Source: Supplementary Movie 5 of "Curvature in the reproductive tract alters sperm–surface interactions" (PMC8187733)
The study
The authors enclose single bull sperm in water-based droplets surrounded by oil, in a microfluidic chip, to make soft curved interfaces with radii like those of the folded lining of the fallopian tube. They film how sperm swim in droplets of different sizes (about 30 to 140 µm radius).

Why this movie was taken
It is the example for a large droplet, 110 µm in radius, to be compared with smaller ones. Thawed, washed bull sperm in buffered salt solution; bright-field, no fluorescent marker, contrast adjusted. The chamber is 62 µm high, so the droplet is a flattened disk and motion is mainly in two dimensions. Single panel: one large droplet held static, with parts of neighbouring droplets around it. A sperm is about 70 µm long. The paper does not identify the other objects inside the droplet. Real time; the printed clock runs from 0.00 to 9.80 s, about 0.07 s per frame. Scale bar (black, bottom left) 50 µm.

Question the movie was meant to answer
How does a sperm move in a droplet of this size, and how are its path and its head orientation related to the droplet's edge over time?

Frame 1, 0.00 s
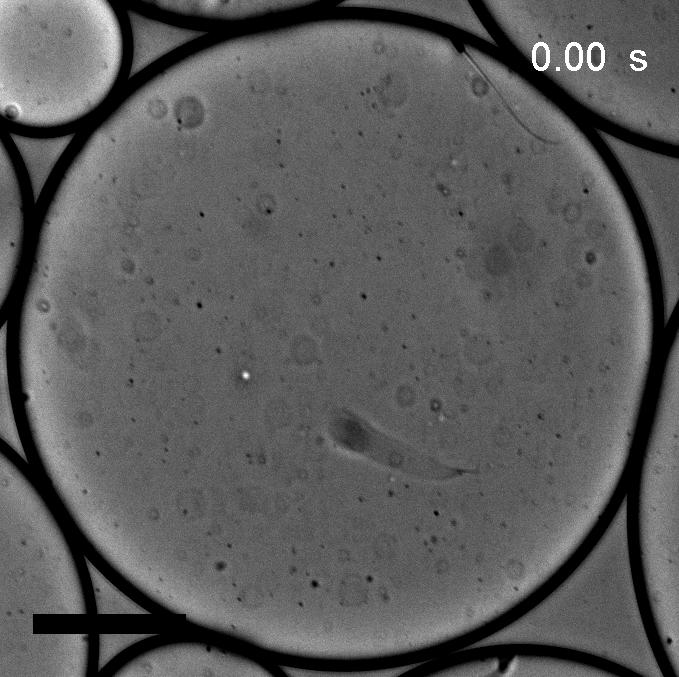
A bull sperm is a self-propelled cell. Its flat, paddle-shaped head carries the DNA, and behind it dynein motors slide microtubules in the flagellum, sending bending waves tailward that push the cell head-first. Mitochondria in the midpiece and glycolysis along the tail supply the ATP. At this scale viscosity dominates, so the cell stops almost at once when the beat stops. Sperm in other chambers tend to accumulate at walls, through contact and through the flow they generate. Here the wall is a soft water–oil interface curving at 110 µm, wider than the cell is long, and the test is whether the sperm follows that curve, leaves it or turns back into the interior.

At the start the sperm is already at the interface. Its head is lost in the dark rim, while the flagellum extends back into the fluid as one smooth, shallow bend, with only part of its roughly 70 µm in view. The front of the flagellum meets the local edge at a shallow angle, perhaps 20–25°, so the head probably points slightly into the wall rather than along it. One frame cannot show beating or progress. The blurred, tapered body in the interior is unidentified; it could be an out-of-focus cell or debris, and whether it propels itself remains to be seen.

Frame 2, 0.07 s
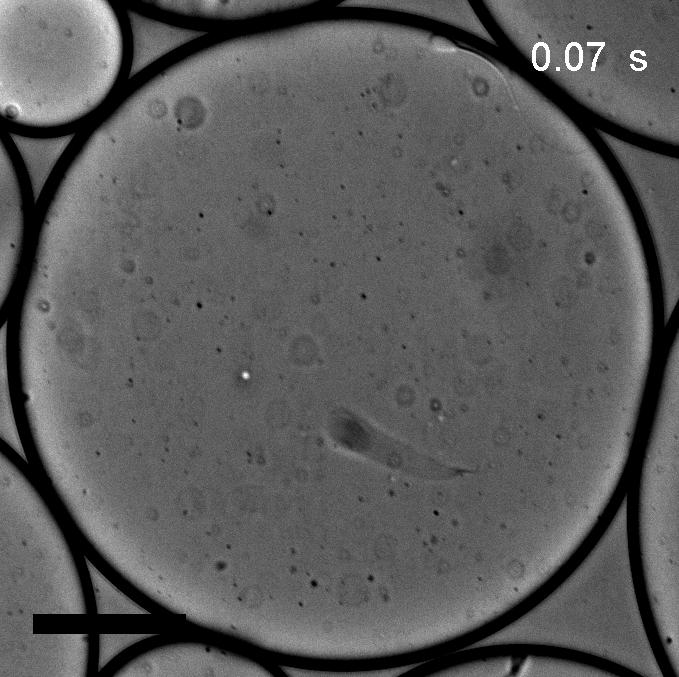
The sperm is beating: within 0.07 s its flagellum changes from a single bend bowed into the droplet to an S shape, with the front part arched outward close to the interface and a faint rear part curving back toward the wall. This is what dynein-driven bending travelling down the tail would produce. In bulk fluid a bull sperm's head swings across its path about 19 times a second (PMC4667638), so a whole beat could pass unseen between frames.

The head now shows as a broad, pale patch just inside the rim, perhaps 5 µm further along the edge and away from the tail, and it lies nearly parallel to the wall rather than pointing into it. That position fits head-first progress, but one step is too uncertain for a speed. The head has turned from dark to bright, the front flagellum has gained a bright edge beside its dark one, and the rear tail has faded. The cell has therefore probably rolled or tilted out of the focal plane, suggesting a beat that is not strictly planar. The tapered interior body has neither moved nor bent, so it shows no self-propulsion yet.

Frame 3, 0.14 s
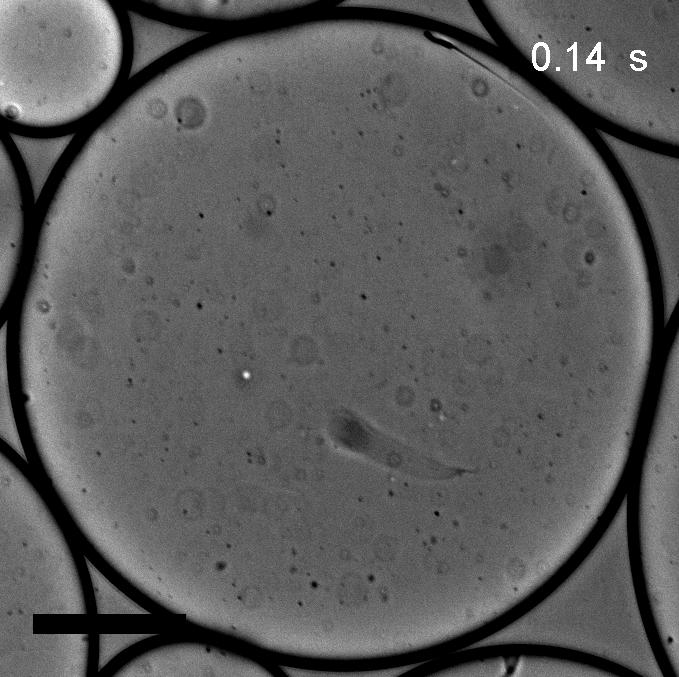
The sperm is still swimming along the interface, and its flagellum has swept from the S-shaped bend back to an almost straight line nearly parallel to the local edge. Bending waves pass down the tail and swing it through each beat, so flagellar angle in a single frame is a poor guide to heading. The 20–25° I inferred at 0.00 s should be read that way: the head, now resolved, points only about 5–10° into the wall.

That slight inward tilt would let thrust keep pressing the cell against the interface, a mechanism proposed for sperm at other walls. The head tip lies perhaps a few µm further along the edge, too little for a speed. The head now looks narrow and dark-edged where it was a bright patch, which fits a flattened head rolling about its long axis, though a change in focus could do the same. The tapered interior body again neither moves nor bends.

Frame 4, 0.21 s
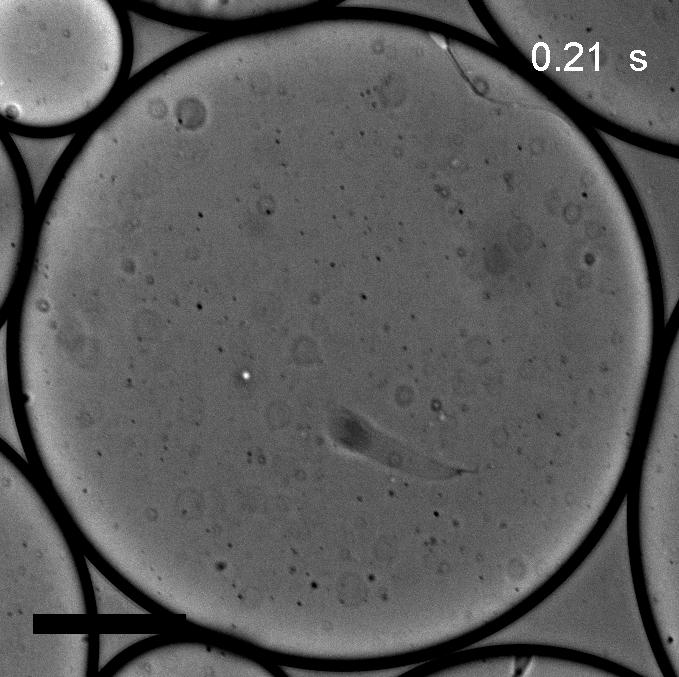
The sperm is in a strongly bent phase of its beat. The front of the flagellum now bows into the droplet, standing roughly 10 µm off the interface, then curves back so that its faint rear lies against the wall. Nearly the whole cell can be traced, braced between head and rear tail.

The head has swung with the flagellum, from about 10° to perhaps 25–30° into the wall, while its tip has barely advanced. Bending at the neck and front flagellum creates side forces that the head must balance, so it yaws every beat, here probably pivoting about its contact with the interface. The steep angle is therefore one phase of an oscillation, and the 5–10° I gave at 0.14 s should not be read as a mean tilt.

The head is bright again, after bright at 0.07 s and dark at 0.14 s, which supports rolling, although frames this sparse cannot give a roll rate. The interface shows no visible dent.

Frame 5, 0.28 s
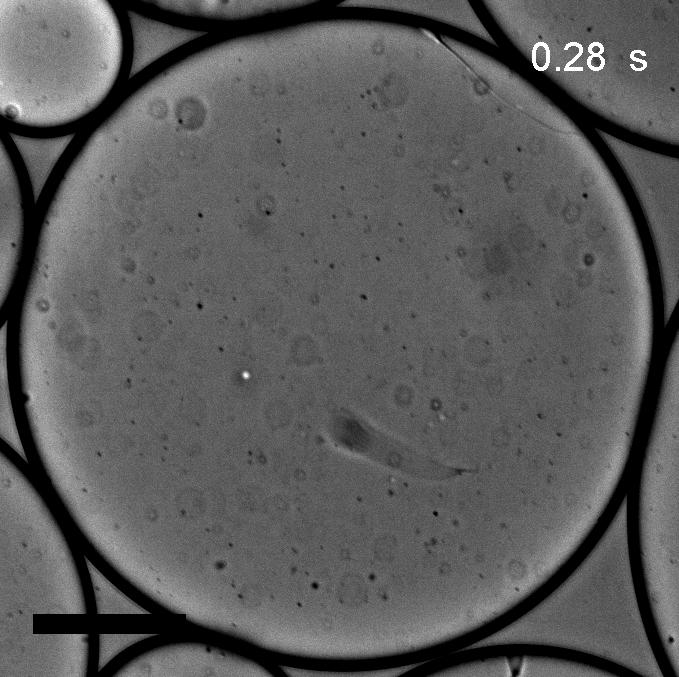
The sperm is now in a less strongly bent phase of its beat. The flagellum forms one shallow arc that cuts across the droplet's curve like a chord. The head sits at the interface, the tail end reaches it again about 60 µm behind, and the middle stands some 9 µm off.

That posture shows how the wall's curvature could contribute to head orientation. A straight cell of this length, touching a 110 µm wall at both ends, would point about 16–17° into it from geometry alone, with its middle only about 4 µm off. The real flagellum stands roughly twice as far from the wall, so its own bend adds to the geometry. The head is at roughly 20–25°, slightly less steep than at 0.21 s; part of this may come from cell length against wall radius, with beat-driven yaw added.

The head tip has moved only about 2–3 µm along the edge, in the same head-first direction, which supports slow progress within a much larger tail swing. The head again looks narrower and dark-edged, consistent with rolling. The interior body remains still.

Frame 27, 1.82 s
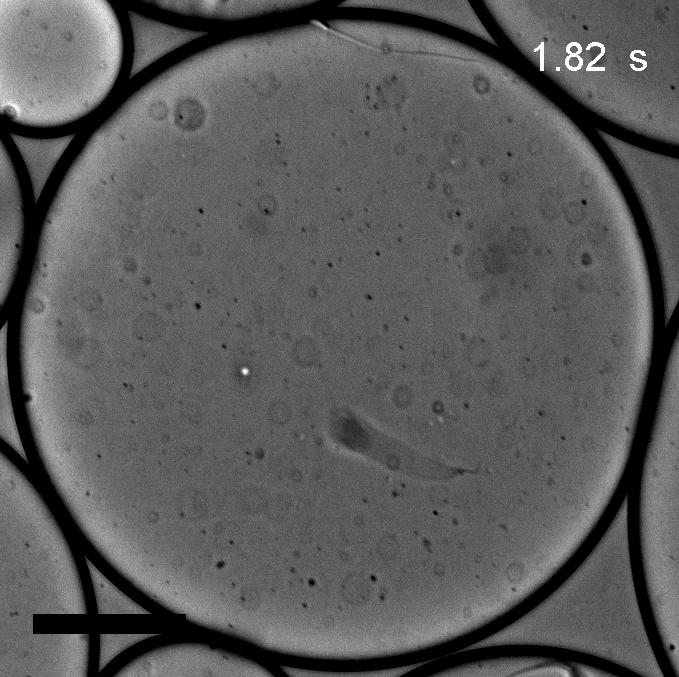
The sperm is following the curved interface. In 1.54 s, probably many beats, its head has advanced about 38 µm along the edge, head-first, averaging roughly 25 µm/s. That is slow beside the roughly 100 µm/s of bull sperm in bulk fluid, and below the 55–60 µm/s of bull sperm swimming flat against glass (PMC4667638). Some thrust may go into pressing on the wall; thawing damage could also contribute.

Over this stretch the wall turns by about 20°, and the cell has rotated by about the same amount. Its head now points about 30° into the wall and its front flagellum 20–25°, with the tail end again near the interface. The head has stayed beside the wall throughout, but this chord-like posture is one recurring phase: at other moments the rear flagellum swings 10 µm or more into the droplet. Outward thrust opposed by the wall probably redirects the cell on average.

The beat swings the head widely, from steeply into the wall to parallel, and at about 0.84 s its tip points roughly 10° away from it. Its dark–bright changes continue, consistent with rolling. The interior body has not moved or bent, so nothing suggests active swimming there.

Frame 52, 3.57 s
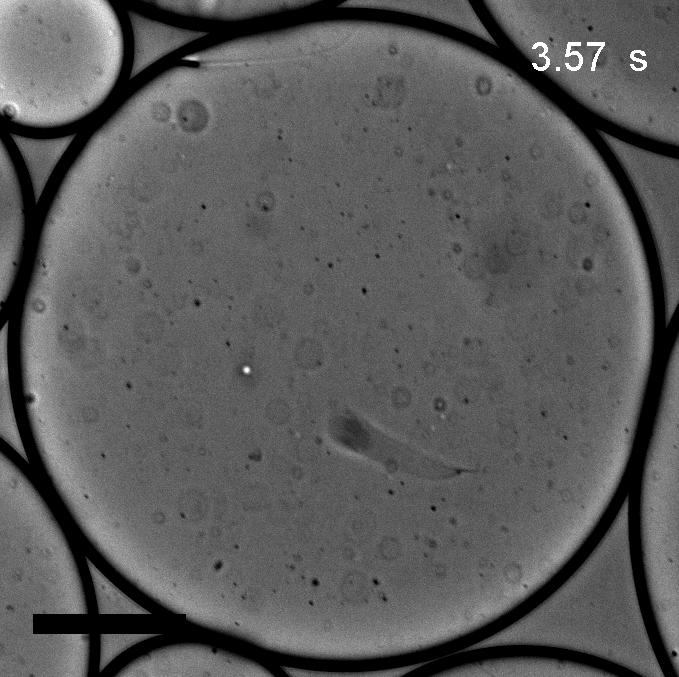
The sperm is still swimming along the curved interface, head-first in the same direction and at an almost unchanged pace. Its head has advanced about 46 µm in 1.75 s, or 26 µm/s against the earlier 25, so thrust and drag appear balanced over many beats, with no sign of the motor failing. Suspended particles nearby have barely shifted, so the cell is propelling itself rather than being carried by flow.

The wall turned about 25° over this stretch and the cell turned with it. At this moment the head is aimed roughly 30° into the wall, with the mid-flagellum some 9 µm off the interface. This repeats the chord-like phase, but the head's average tilt over the stretch is smaller, around 10–15°. Within beats it swings from about 35° into the wall to parallel or a few degrees away from it, while the front flagellum alternately lies along the wall and bows inward.

The head alternates between a broad bright oval, usually when it lies parallel, and a narrow dark edge. This is the strongest evidence yet that the flattened head is rolling or rocking about its long axis.

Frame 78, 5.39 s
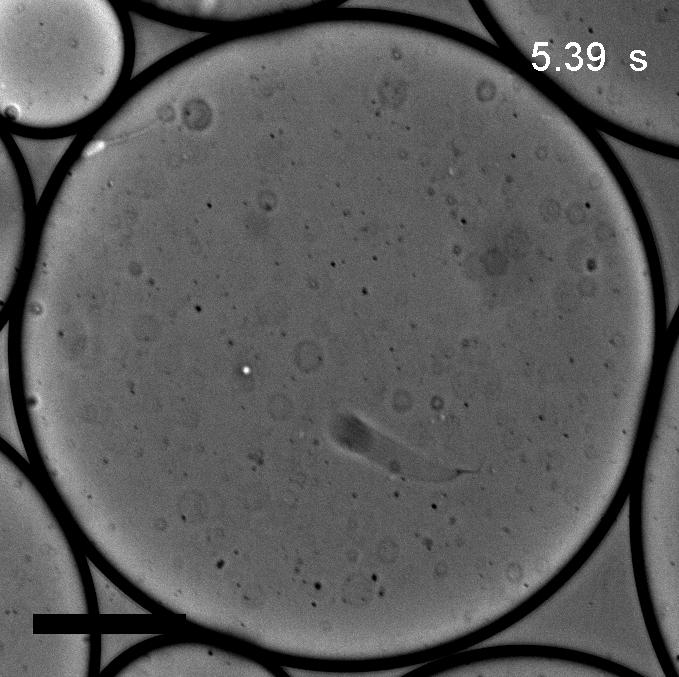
The sperm keeps to the curved interface at a steady cruise. Its head has advanced about 43 µm in 1.82 s, or 24 µm/s, so the flagellar motor is delivering constant average thrust. Since 0.28 s it has covered roughly 125 µm, nearly two cell lengths around some 70° of wall, which argues against a brief encounter and for stable boundary following.

The stretch just passed includes contact with a smaller neighbouring droplet, yet the cell did not turn away, and the rim was not measurably pushed outward where it could be followed. The wall turned about 25° and the cell with it. The head now points roughly 25° into the wall, with the front flagellum steeper at about 30–35°. Within beats the head still swings from about 35° into the wall to parallel or just past it. Near 3.6–3.9 s, in such a parallel, broad-faced phase, its centre stood some 4–5 µm inside the dark rim before the next sweep brought it back. Contact therefore seems to be renewed with each beat rather than held, and the wall probably turns the cell through these repeated pushes.

The alternation between broad bright and narrow dark persists, consistent with continued rolling. A round body close to the flagellum shifted only about 1 µm, so any flow carrying it is weak, or it lies at another depth.

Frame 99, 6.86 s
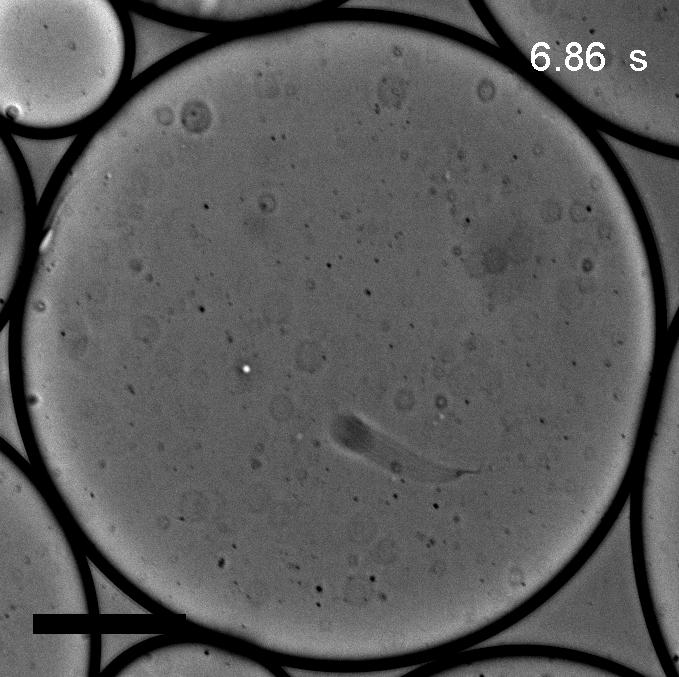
The sperm is still swimming along the interface. Its head advanced about 33 µm in 1.47 s, roughly 22 µm/s, so average thrust has barely changed. It has now covered about 160 µm around nearly a quarter of the droplet without leaving the edge, even where a second neighbour presses on it, so a touching droplet does not seem to release it.

The wall turned about 20° and the cell turned with it. The head now points roughly 15° into the wall, and the front flagellum lies unusually close to the edge, within about 3 µm over some 25 µm of its length. That is probably one phase of the beat: over this stretch the head still swung from parallel to about 30° into the wall, and its average tilt was no smaller than before. The movie therefore does not show the contact changing the cell's alignment.

The head alternated strongly between broad bright and narrow dark until about 6.2 s, which again fits rolling. In the last half second it stayed bright in nearly every frame but varied in width, so its roll is harder to read here. The interior body remains inert, and nearby round bodies have hardly moved.

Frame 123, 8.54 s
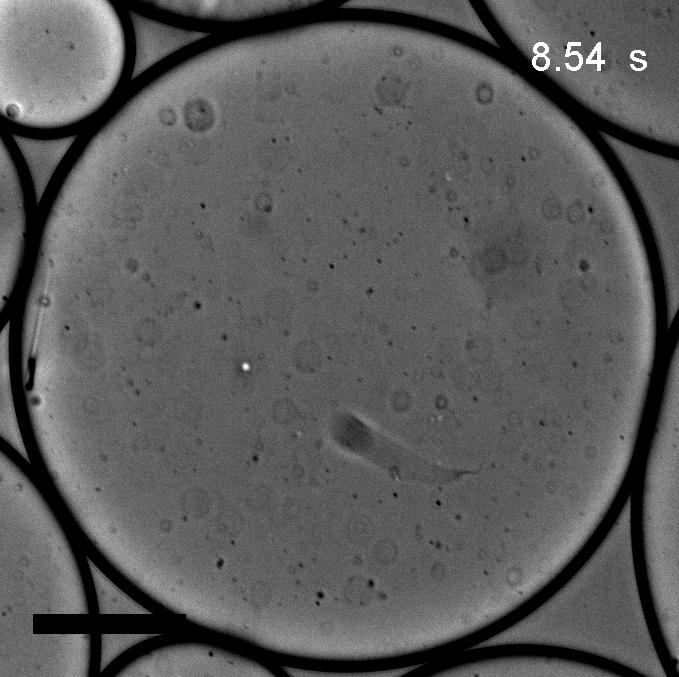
The sperm has carried its boundary-following past the second neighbour's contact and is still swimming head-first. Its head advanced about 48 µm in 1.68 s, roughly 28 µm/s, within measuring error of earlier speeds, so average thrust is holding. It has now covered about 205 µm, nearly a third of the droplet, without leaving the edge.

The wall turned about 25° and the cell turned with it. The head now points roughly 12° into the wall and the front flagellum about 15°, while successive phases range from slightly away from the wall to about 40° into it. The average tilt into the wall therefore persists beyond the contact.

Near 7.6–7.8 s the head passed between the wall and a ring-shaped body about 5 µm inside it. That body shifted about 2 µm backward, opposite to the swimming direction, and 1–2 µm away from the wall. Fluid displaced by the passing cell, or a direct push, could do this, on top of a slow drift in the droplet.

The head again changes from a broad bright oval to a narrow dark profile, renewing the evidence for rolling. A small body at the interface just ahead has moved no more than about 1 µm, so the swimmer has not pushed it along. The large interior body remains inert.

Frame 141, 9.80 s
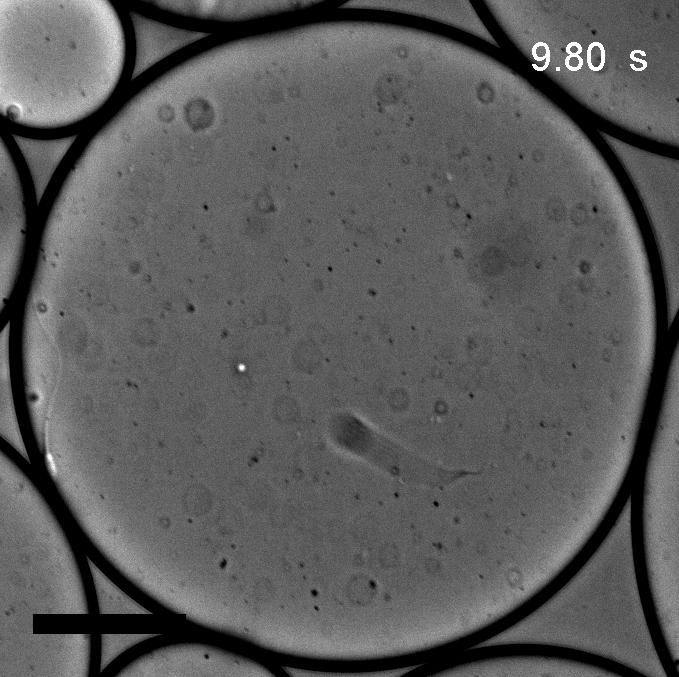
The sperm ends the movie still swimming head-first along the interface. Its head has advanced about 30 µm in 1.26 s, or 24 µm/s, so average thrust is undiminished. It has passed the small body at the wall, which shifted only about 1 µm backward. At about 8.75 s the head stood on the droplet side of that body, pointing roughly 10° away from the wall; within a few frames it slid along the wall side, and the flagellum then swept across the body to its droplet side. Crossing it without carrying it along suggests that cell and body lay at different depths.

The wall turned about 15° and the cell kept pace. The head ends only 5–10° into the wall and the front flagellum about 20–25°, but recent phases run from parallel to 30°, so this is a shallow moment of the yaw. The mid-flagellum stands about 12 µm off while its faint rear returns to the wall.

Over about 240 µm, a little over a third of the droplet, the sperm never left the edge. At this radius the path is therefore stable boundary following, with the head oscillating about a modest tilt into the wall. Redirection by the wall against outward thrust remains the likely mechanism, though forces were not measured.

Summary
This bull sperm follows the droplet's soft edge because it drives itself forward while pointing, on average, slightly into the wall. Dynein-driven bends pass down the flagellum and push the cell head-first. The edge probably blocks the outward part of that thrust and turns the cell as the wall curves away.

At 0.00–0.28 s the cell is already at the interface. Its tail changes shape from frame to frame while its head yaws between parallel and about 30° into the wall. By 1.82 s it has clearly advanced along the edge. A chord-like posture, with head and tail end at the wall and the middle about 9 µm off, recurs as one phase of the beat; at other phases the rear flagellum swings 10 µm or more into the droplet. The cell cruises to 9.80 s at about 25 µm/s by the printed clock, covering some 240 µm, a little over a third of the circumference. It passes two neighbouring droplets' contacts, a ring-shaped body and a small body at the wall without leaving the edge, slowing noticeably or measurably denting the interface. The head alternates between broad bright and narrow dark through most of the run, consistent with rolling.

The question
In this 110 µm droplet the sperm swims along the edge in one direction, without reversing or entering the interior. Its body turns with the wall. Its head oscillates from about 10° away from the wall to roughly 35–40° into it, around an average tilt of perhaps 15° into the wall. The parallel or outward-turned phases (0.84, 3.64, 8.75 s) and the steep ones (0.21, 1.82, 3.57 s) show this, and the straight track shows a steady pace throughout.

The movie answers clearly for this cell over 9.8 s, and only partly for droplets of this size: it shows one sperm, less than one lap, no approach to the wall, and sparsely sampled beats. The paper's longer Movie 6 starts with these same frames and shows continued circling in the same direction, about three laps. Its printed clock gives 0.045 s per frame instead of 0.07 s, so absolute speed is uncertain: about 25 µm/s by this clock, 38 µm/s by the other. Path and angles do not depend on this. How sperm behave in smaller droplets needs the other movies.

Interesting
First, the head's bright–dark flicker persists along the wall. In bull sperm swimming within 1 µm of glass, the beat is flat and the head does not rotate, whereas in bulk and near-wall swimming it does (PMC4667638). Rolling bovine sperm have been found to follow walls stably (PMC8387022). The flicker here fits the rolling kind. I am confident of the alternation, less so of full rolls, and not of the rate. The head angle repeats at about 4 Hz in these frames, which may be a faster beat sampled too slowly. Filming at 200 frames/s or more, with several focal planes, would test it.

Second, bodies beside the track move little, and backward. The ring-shaped body shifted about 2 µm rearward as the head passed between it and the wall at 7.6–7.8 s, then drifted back; the body at the edge shifted about 1 µm near 9 s. Local flow or contact could cause this, though slow drift is not much smaller, so confidence is low to moderate. Tracer beads at known depths would help.

Third, a second sperm, with head and tail visible, moves along a neighbouring droplet's edge (0.00–1.82 s) in the opposite sense. From its visible arc that droplet is smaller, roughly 75 µm in radius, and this head often stands nearly perpendicular to the edge. Steeper pointing may go with tighter curvature, and direction need not be fixed handedness. Confidence is low because it is cropped. Scoring angle and direction in many droplets would test both.

